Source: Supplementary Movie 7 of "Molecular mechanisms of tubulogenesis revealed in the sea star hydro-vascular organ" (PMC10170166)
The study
The authors use the transparent larva of the sea star Patiria miniata to ask how cells build a tubular organ. The hydro-vascular organ starts as two tubes, left and right, arising from mesodermal cells at the tip of the growing gut. They combine live imaging with tests of signalling pathways.

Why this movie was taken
It is part of the basic description of cell behaviour in an undrugged larva, embedded in agarose and filmed from about late gastrula to early larva. All nuclei carry H2B-GFP (white). Single panel; each frame is a maximum projection of a spinning-disk z-stack (3 µm steps), taken every 5 min. Printed clock in hours:minutes, 01:35 to 41:25. Scale bar 20 µm. The image's vertical axis is the anterior-posterior axis, the horizontal one left-right. Coloured, numbered dots (1 to 5) mark manually tracked nuclei of the right tube, on the right of the image; coloured lines are their paths. Companion movies of the same larva track stalk and left-tube cells.

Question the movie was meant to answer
Do individual right-tube cells move during tube formation and, if so, in which directions and when?

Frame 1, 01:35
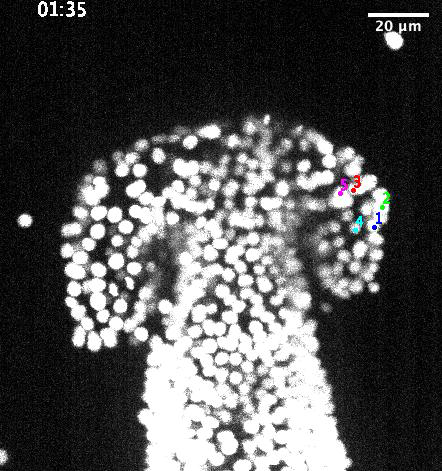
Mesodermal cells at the tip of the sea star's gut are building the paired tubes of the hydro-vascular organ, and two pouches already flank the tip. They are epithelial outgrowths pushing into the fluid-filled body cavity. In sea stars generally, such pouches become the larval coeloms, and the left one opens outside through the hydropore and later contributes to the water vascular system. A tube like this could lengthen by division, cell rearrangement, shape change or directed migration. Tracking nuclei tests whether cells move, when and which way; H2B-GFP marks chromatin, so membranes and lumen must be inferred.

The sides are not matched: the left pouch reaches roughly 15–20 µm further toward the posterior than the right and shows more nuclei, though tilt or depth could contribute to this. Below them, nuclei crowd along the gut stalk, where overlapping layers in the projection hide single cells. The few isolated nuclei outside the organ are probably mesenchyme cells.

In the right pouch, cells 1 and 2 sit on the outer flank, 3 and 5 at the anterior shoulder, and 4 closer to the gut. More nuclei already lie posterior to all five. No paths exist yet, so this frame gives starting positions only.

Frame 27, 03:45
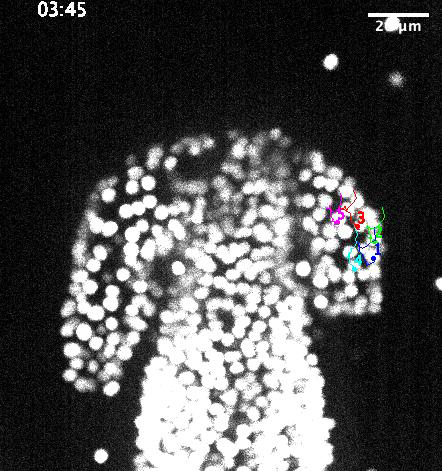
The cells of the right tube are now moving, and mainly toward the posterior. All five tracked nuclei travel about 9–13 µm that way in just over two hours. The organ's anterior edge also moves back about 4 µm, so some of this is whole-larva drift or tissue displacement. The right tube's tip advances only about 6 µm, though, so the tracked cells are gaining on it, which suggests movement within the tube.

Their paths wander sideways. Cell 1 swings toward the gut, comes close to cell 4 and then returns outward, while cells 3 and 5 draw apart. Such changing spacing suggests neighbours slip past one another in the epithelium, though projection hides movement in depth.

The left tube extends faster, about 15 µm, and its posterior end narrows, widening the left-right difference in reach to roughly 27 µm. Early on, two compact, elongated nuclei there resemble separating anaphase chromatin, so division probably accompanies the movement; whether it drives elongation is not shown.

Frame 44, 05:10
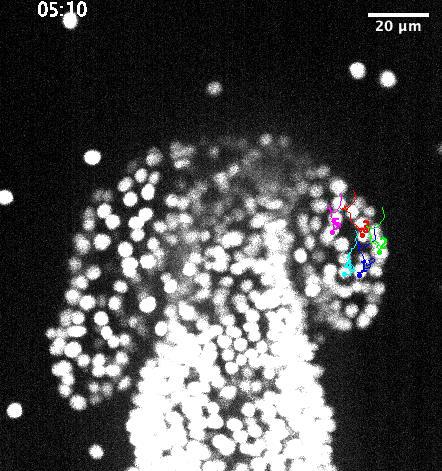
The right-tube cells are still moving posteriorly, but more slowly and along increasingly separate paths. Over 85 minutes they gain only about 1.5–5.5 µm in that direction, while the right tip advances about 5 µm. Apart from cell 1, they no longer keep pace with the tip, so the earlier gain on it was not sustained. Roughly 2 µm of posterior shift at the organ's anterior edge suggests some shared displacement.

Cells 1 and 4 veer toward the gut, cell 2 moves outward, and 3 and 5 separate further. Cell 1 leaves cell 2 and closes on cell 4. This spread supports changing neighbour spacing, through rearrangement, local widening or both. The right tip rounds up as nuclei border a darker centre, possibly fluid-filled lumen, although H2B-GFP cannot show it directly.

The left tube's extension slows to a similar 5 µm, and its posterior end bulges outward. More isolated nuclei, probably migrating mesenchyme, now occupy the body cavity.

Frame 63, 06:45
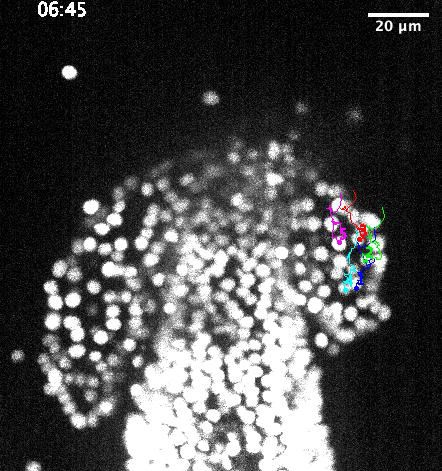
The right-tube cells keep moving posteriorly, but unequally. Cells 1 and 4 advance about 4.5–5 µm side by side, roughly matching the tip, while cells 2 and 5 gain about 3 µm and cell 3 only about 1 µm. Cell 2 also turns about 5 µm toward the gut as cell 5 moves outward. The group therefore narrows from about 16 to 8 µm and lengthens slightly, reversing the earlier spread.

This hints at cells converging as the tube extends, but its outer edge hardly moves inward at cell 2's level. Cell 2 may instead be moving around the tube wall, partly in depth, or the tissue may be twisting.

The right tip flares outward beyond a slight waist late in the interval, so local bending or widening accompanies its growth. The left tube advances about 6 µm while its flank bulges outward and its tip tapers, with nuclei lining a darker centre, probably lumen. Some of this reshaping may reflect larval tilt, since the stalk's densest nuclei also shift posteriorly.

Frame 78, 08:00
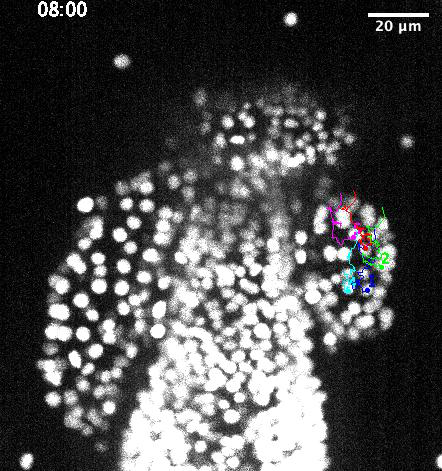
The right tube's posterior movement has nearly stalled, and its cells now shift mainly outward as the pouch widens. Cells 1, 2 and 5 move about 4–5 µm away from the gut, cell 3 about 2 µm and cell 4 hardly at all. Posterior gain is at most about 3 µm, cell 5 even slips slightly anteriorly, and the tip does not advance.

The outer wall bulges about 4 µm at cell 2's level, so much of this motion is probably tissue carrying its cells. Still, cells 1 and 4, formerly close, separate, so displacement is uneven. The earlier convergence and flared tip both reverse as the pouch rounds up; lumen inflation or shape change could do this. The left tube gains only about 3 µm.

Anterior to the gut tip, a patch of small, crowded nuclei emerges progressively. It is probably oral ectoderm where the mouth will form, approaching the gut or brought into the imaged volume by larval rotation. Such rotation could also contribute to the outward shift.

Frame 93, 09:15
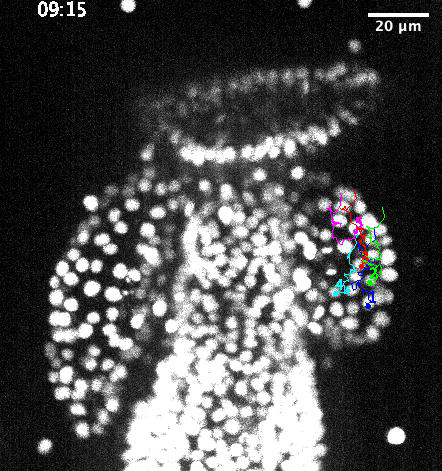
The right tube's posterior cell movement resumes, so the stall was only temporary. Cells 1, 2 and 3 move about 5–6 µm posteriorly, although the tip hardly advances and the outer wall stays put. Cell 2 also shifts inward, cell 4 moves mainly toward the gut, and cell 5 slips about 2 µm anteriorly. The gap between cells 3 and 5 more than doubles. Such divergence inside a nearly fixed outline argues against uniform drift and favours cells rearranging or the wall shearing, though twisting in depth could contribute.

Both tubes divide while elongation pauses. Early on, two compact, parallel nuclei in the left wall lie about 7 µm apart from left to right, like separating chromatin. In the right tube's gut-facing part, a compact bar at 09:00–09:10 gives way at 09:15 to two bars about 7 µm apart along the anterior-posterior axis, as in anaphase.

Anterior to the gut, the presumed oral ectoderm changes from a patch into a broad ring of nuclei around a darker centre. This fits an infolding stomodeum, but a curved sheet shifting through the imaged depth could look the same. Sharper gut-tip nuclei make such a shift plausible.

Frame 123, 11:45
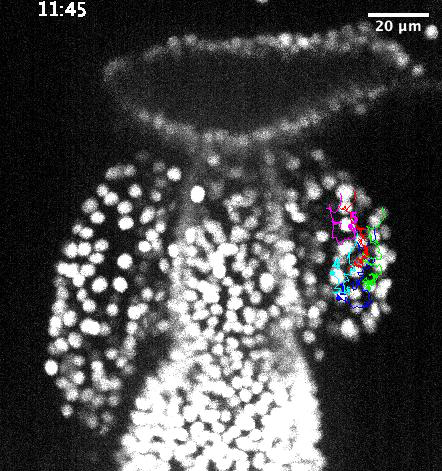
Posterior movement in the right tube gives way to a slow anterior shift of its whole wall, with cell 1 crossing toward the gut. Cell 1 travels about 10 µm toward the gut, slowly until about 10:30 and faster afterwards, and nears where cell 4 was. Cell 4 climbs about 7 µm anteriorly along the gut-facing side, while cells 2, 3 and 5 move no more than about 2.5 µm. The right pouch's nuclei together shift about 4 µm anteriorly, mostly after 10:30, while left-pouch nuclei hardly move.

Part of cell 4's climb is therefore shared by the tissue, as expected if the right wall turns or rolls, although the outline barely changes. Cell 1 goes against neighbours such as cell 2, so sliding within the epithelium probably adds to this; movement in depth could look similar. Neither tube's tip advances, so cell movement is uncoupled from net elongation.

The presumed oral ectoderm ring widens by roughly a quarter or more as its nuclei dim and spread apart, its centre still almost empty of nuclei. Growth may contribute, but the broad ring fits a curved sheet cut by the imaged volume, weakening the case for an infolding stomodeum. No mouth-gut fusion is visible.

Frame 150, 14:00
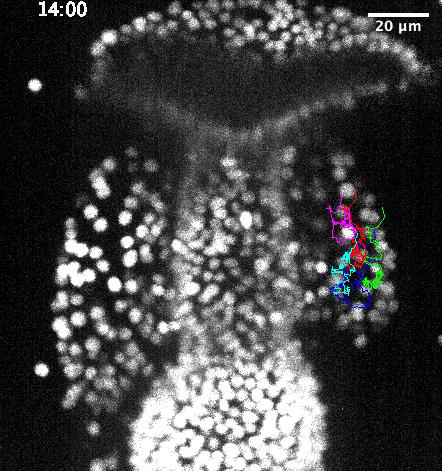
The right-tube cells stop making long excursions, and their shorter moves all end slightly more anterior. Cell 1 shifts about 4 µm that way and the others about 1–2 µm, while cells 3 and 5 drift toward the gut and cell 4 outward. The right pouch's nuclei together shift about 2 µm anteriorly while the left pouch's do not, so the drift is probably the right wall still turning or sinking in depth, with local jostling on top. The outline and tip barely change. The right nuclei dim, fitting such a turn. The left tip does not advance either; its dim posterior nuclei seem to withdraw, probably by leaving the imaged depth, since the rest of the pouch stays put.

The gut's narrow anterior part now meets the wider region behind it at a sharper, rounded shoulder, perhaps the foregut–midgut boundary, although anterior dimming exaggerates the contrast.

The presumed oral ectoderm gains nuclei along its anterior rim while the posterior rim fades and bends into a shallow V toward the gut tip. This keeps an infolding stomodeum plausible, more than my last note allowed, but a tilting sheet could also do it. No mouth opening is visible.

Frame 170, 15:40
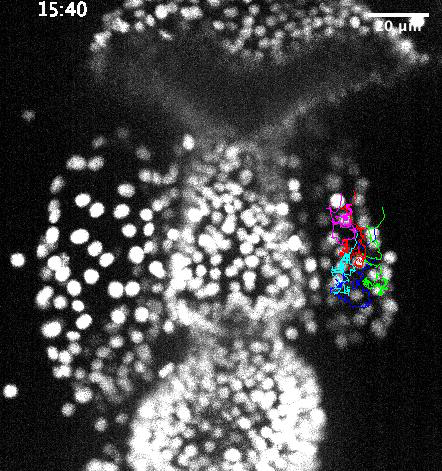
The left pouch is swelling rather than lengthening. Its outer wall moves out by about 5 µm, mostly in the last 35 minutes, and its nuclei spread apart and look larger while the tip hardly advances. Lumen filling that stretches and flattens the wall is a likely cause, but a shift of this wall toward the objective could add to it, since foregut nuclei sharpen too. A compact, bar-shaped nucleus partway through resembles a metaphase plate, so division probably continues.

The right tube also holds its length. Its cells move only a few micrometres in different directions: cell 5 anteriorly, cell 2 outward and cell 3 apparently toward the gut, again local jostling.

The gut now narrows behind the brightened foregut, so the foregut–midgut boundary is not just an effect of anterior dimming. The oral ectoderm's V steepens as its sides shift anteriorly while its apex stays by the gut tip. This favours an infolding stomodeum held near the foregut, though tilt remains possible; no opening is visible.

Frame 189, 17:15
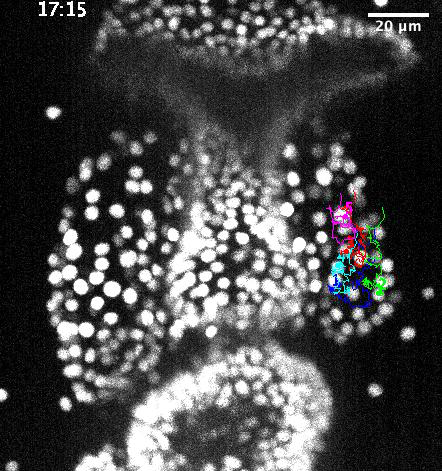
The left pouch loses the outward bulge of the last interval: its outer wall moves back about 3 µm early on, and its tip does not advance. Meanwhile the right pouch's dim anterior nuclei brighten into a clear arc, and the midgut changes from a sheet of nuclei into a ring around a dark centre, its lumen. This suggests the larva is rolling or shifting through the imaged depth, so my lumen-filling reading of the left pouch is weaker, although fluid leaving the lumen could also narrow it.

The right tube's cells still jostle, with net shifts of a few micrometres and no shared posterior drift, as its tip and outer wall hold.

The oral ectoderm's V deepens into a funnel. Its walls converge, then run side by side into the foregut's anterior end, with a dark channel between them. This strengthens the infolding-stomodeum reading and suggests mouth and foregut are joining, but a nuclear label in projection cannot prove an open passage. Behind the foregut, the boundary with the midgut sharpens into a constriction.

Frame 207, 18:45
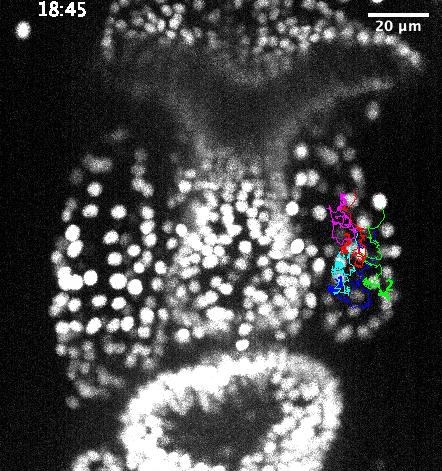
The right tube's cells are still rearranging locally while the organ holds its length. Cells 1 to 4 shift only about 2 µm, whereas cell 5 moves about 3 µm anteriorly, mostly in the second half, slightly widening its gap from cell 3. The tip stays almost in place, so whole-tube drift is an unlikely cause, though the wall could be turning in depth.

The left tube also fails to lengthen, but it is still dividing. In its gut-facing half, a compact bar-shaped nucleus, like a metaphase plate, is replaced 15 minutes later by two small bright bodies about 7–8 µm apart along the anterior-posterior axis, as expected for anaphase. A division oriented this way could add cells along the tube, but one event shows no bias.

The midgut's nuclear ring becomes more complete around a broader dark lumen as the left tip dims, so continued rolling probably mixes with growth. The oral funnel persists, supporting infolding, but its channel into the foregut looks no more open.

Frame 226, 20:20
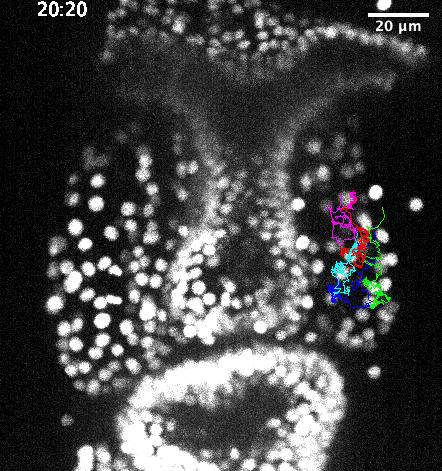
The foregut now shows as a hollow tube in line with the oral funnel. The sheet of nuclei that covered it thins from its anterior end backward, leaving nuclei along two side walls around a dark centre, and the funnel's walls run into these. This strengthens the case that mouth and foregut are joining, though an open passage remains unproven. The lumen need not be newly formed: posterior left-pouch nuclei sharpen over the same period, so the larva is probably still rolling or shifting in depth, taking the covering wall out of the imaged volume.

The left tube does not lengthen, but another cell divides there. A bar-shaped chromatin mass becomes two parallel bars about 9–10 µm apart along the anterior-posterior axis, as in anaphase. This matches the last division's orientation, but two events cannot establish a bias.

Right-tube cells make individual moves. Cell 3 shifts about 5–6 µm outward, mostly within the first 20 minutes, and cell 4 about 4 µm outward later; cell 2 goes about 4 µm posteriorly and then a similar distance toward the gut. The pouch's nuclei as a whole shift only about 1 µm, so these cells are probably moving past neighbours. The tip gains perhaps 2 µm, too little to distinguish renewed elongation from tilt.

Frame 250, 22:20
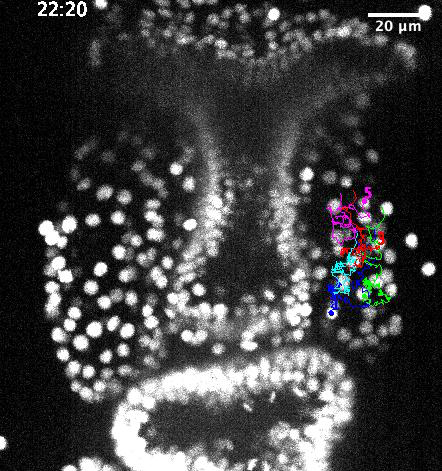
Right-tube cells make another burst of local movement without lengthening the organ. In the second half of the interval, cells 5 and 3 shift about 5 µm outward, and late on cell 1 moves about 4 µm posteriorly along the gut-facing side. The tip and outer wall barely move, so these differing directions again favour cells sliding within the epithelium, although turning of the wall in depth remains possible.

In the left tube, the chromatin bars seen separating at 20:20 round up into two nuclei within 20 minutes, confirming a division. That tube's tip gains only about 2–3 µm, little evidence of renewed elongation as its anterior nuclei dim.

The foregut's covering nuclei continue to thin out, leaving an almost continuous dark channel from the oral funnel into its wider posterior part. This supports a joined mouth and foregut, although a shift in depth also exposes lumen and no flow is visible. The midgut ring broadens slightly; small, bright bars near its lumen may be dividing nuclei or shed cells.

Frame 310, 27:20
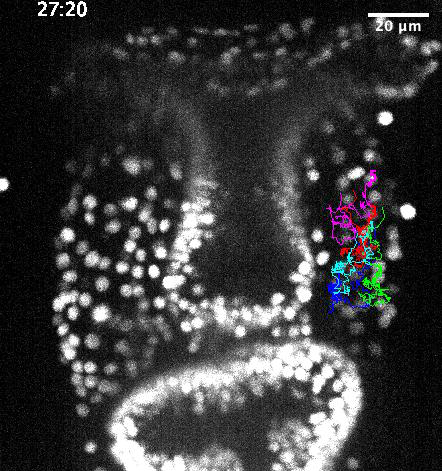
All five right-tube cells now move toward the anterior, reversing their early posterior migration. Cells 1, 3 and 4 advance about 8–9 µm and cells 2 and 5 about 5–6 µm, with cell 4 entering territory cell 3 occupied earlier. Cell 5 moves mainly after 25:40. The right pouch's nuclei together shift about 5 µm the same way, mostly after 25:40, while the left pouch and midgut move only about 1 µm. Most of the surge is therefore shared by the right wall, which may be turning, rolling or extending that way, rather than the whole larva drifting; the extra travel of cells 1, 3 and 4 suggests some movement past neighbours. The tube's posterior nuclei fade and more appear anteriorly, fitting a turn.

The left tip gains about 4–5 µm, mostly by 24:50, while its outer wall draws inward: modest lengthening with narrowing, though rolling could contribute.

The foregut's posterior lumen widens from about 25 to 37 µm above a flatter floor, forming a flask-shaped chamber. Fluid filling or wall growth is plausible; a shift in depth may exaggerate it. The oral ectoderm's nuclei become sparser and elongated left to right, suggesting a stretched or thinning sheet.

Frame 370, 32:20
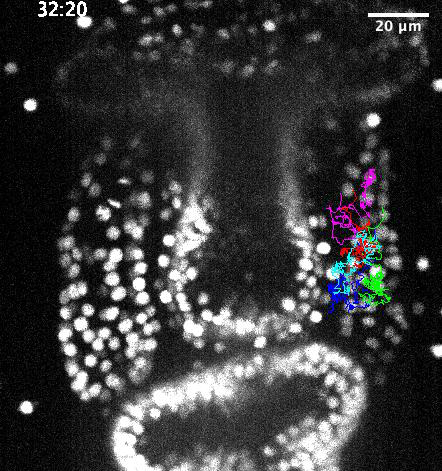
The left pouch is resolving into a distinct sac alongside the foregut. From about 29:00 its gut-facing nuclei line up into a continuous wall around a rounded posterior end, and a dark gap clears between this wall and the foregut. The epithelium may be smoothing around its lumen or separating from the gut, but rolling could also bring this wall into view. The tip ends roughly 5 µm further anterior, so the modest lengthening I reported at 27:20 was not sustained or was partly tilt. Two thin chromatin bars about 8 µm apart, mainly along the anterior-posterior axis, look like another anaphase, so cells keep dividing without net elongation.

In the right tube, the anterior surge stops and most cells give it back. Cell 1 returns about 7 µm posteriorly, mostly between 30:40 and 31:30, and also moves about 5 µm outward; cell 3 falls back by roughly 8 µm, cell 4 by about 4 µm and cell 2 by about 2 µm. Cell 5 alone holds its anterior position. From about 29:50 the midgut and left pouch also shift 2–4 µm posteriorly, so larval drift carries part of this, but cells 1 and 3 move further. Dim posterior nuclei reappear, so tissue moving through depth probably contributes to both the surge and its reversal.

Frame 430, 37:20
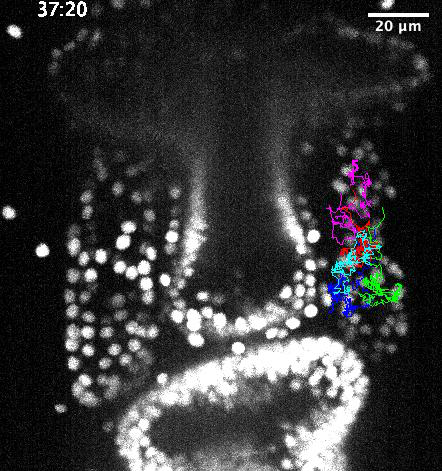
The right tube's cells still shift locally, with no common direction and no lasting extension of the organ. Cell 2 moves about 6 µm outward by 33:10 and stays there, whereas cell 5 moves roughly 3 µm anteriorly and 6 µm toward the gut, mostly by 34:50. Cell 1 works around the posterior end of its old range, and cells 3 and 4 add little new path. The tube's anterior part, narrow at first, broadens, so changing wall shape may carry some cells, though its dim nuclei also suggest a shift in depth.

The left tube holds its length as its outer wall draws in 2–3 µm. Its posterior and gut-facing nuclei become fewer and dimmer, so the continuous wall I described at 32:20 partly reflected imaging depth, although the gap from the foregut persists. The covering oral-ectoderm nuclei also vanish, leaving a broad rim, as the sheet moves out of the imaged volume.

Round, bright nuclei remain along the foregut's outer surface, possibly mesenchymal or coelom-derived cells that will form its muscle.

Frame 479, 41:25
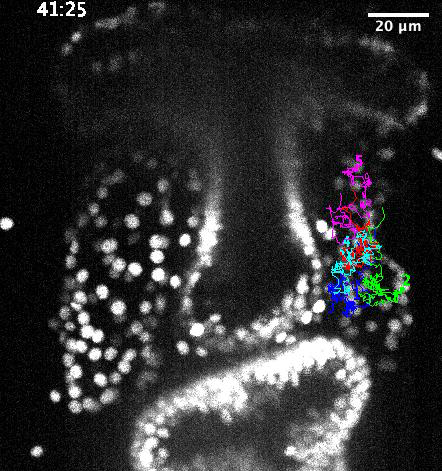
The right tube ends the movie with its cells still rearranging locally rather than migrating together. Cell 2 edges about 3 µm outward, cells 1 and 2 slip about 3–4 µm anteriorly, cell 5 passes its earlier anterior limit by only about 2 µm, and cells 3 and 4 work back toward the gut, their overlapping paths hiding exact distances. The tip roughly holds its place. Across the movie, posterior migration is therefore mainly early and followed by local movement, with an anterior surge around 22–27 h that most cells later give back but that leaves cell 5 far from cells 1 and 2. Such dispersal favours neighbour exchange, though projection hides turning of the wall.

The left pouch rounds anteriorly and its tip gains perhaps 2 µm, but the midgut shifts about 2–3 µm posteriorly too, so the tip may simply be carried. The foregut and midgut together shift about 3 µm toward the right tube, gradually from about 38:45, while nuclei at the foregut–midgut junction come and go. Larval tilt or gut movement could explain this; images 5 minutes apart cannot establish muscle activity or swallowing.

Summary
Mesodermal pouches at the sea star gut tip become paired tubes beside the foregut. From 01:35 to 08:00 both extend toward the posterior, the left by about 28 µm and the right by about 15 µm. The tracked right cells move about 15–21 µm the same way, much of it with the rest of their pouch. Afterwards neither tip makes a lasting advance, and the left tip appears to lose 8–10 µm between 11:45 and 17:15 as its posterior nuclei fade. Cells keep moving: cell 1 moves toward the gut by 11:45, local moves follow, and all five surge anteriorly between about 22 and 27 h, most of them later returning. Cells divide in both tubes; one left-tube division at about 20:15 is confirmed when two nuclei form.

Meanwhile oral ectoderm forms a funnel (about 15–17 h) that lines up with the foregut, whose lumen appears by about 20 h and widens by 27 h, behind a constriction from the midgut. Migration, division and wall shape change probably act together, but forces and lumen filling were not measured. Rolling of the larva through the imaged depth accounts for some apparent shape changes.

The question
Yes, individual right-tube cells move, and the movie answers the question partly. Between 01:35 and 08:00 all five go posteriorly, fastest before 03:45. From 08:00 to 14:00 directions diverge, then the right wall as a whole shifts about 6 µm anteriorly. Local moves of a few micrometres follow, then an anterior surge of 5–9 µm at about 22–27 h, mostly shared by the pouch's other nuclei; by 32:20 cells 1 to 4 move back by 2–8 µm while cell 5 stays. By 41:25 cell 5 lies roughly 40 µm from cell 2, about 14 µm at the start, so the cells did not simply move as one block. However, early posterior travel roughly matches the shift of the whole right pouch, so how much is active migration is unresolved. Five cells, one larva, projection and possible rolling limit the conclusion.

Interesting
1. The left tube reaches further posteriorly than the right from 01:35; the difference is about 30 µm by 08:00 and about 20 µm by 17:15. This may reflect early left-right patterning that later favours the left hydropore; left and right coelom cells of this species do differ in gene expression (PMC10396339). I am fairly confident of the difference, less of its size. Test: depth-resolved measurements in many larvae, with Nodal or BMP signalling perturbed.

2. Chromatin separates along the anterior-posterior axis at about 17:55, 20:15 and 32:15 in the left tube and 09:15 in the right, but mainly left to right at about 01:40 and 08:10 in the left tube. Divisions therefore have mixed orientations, without lasting elongation to match. They might add cells to the wall while other processes set its length. Division is likely, an orientation bias unsupported here. Test: membrane and spindle labels with 3D division angles, plus blocking division.

3. The oral funnel meets the foregut, whose lumen then widens into a chamber while round nuclei sit on its outer surface (17:15–37:20). Mouth opening may let fluid enter as muscle precursors gather. The alignment is clear; passage, filling and nuclear identity are uncertain. Test: dye or bead uptake, membrane imaging, and muscle markers with lineage tracing.

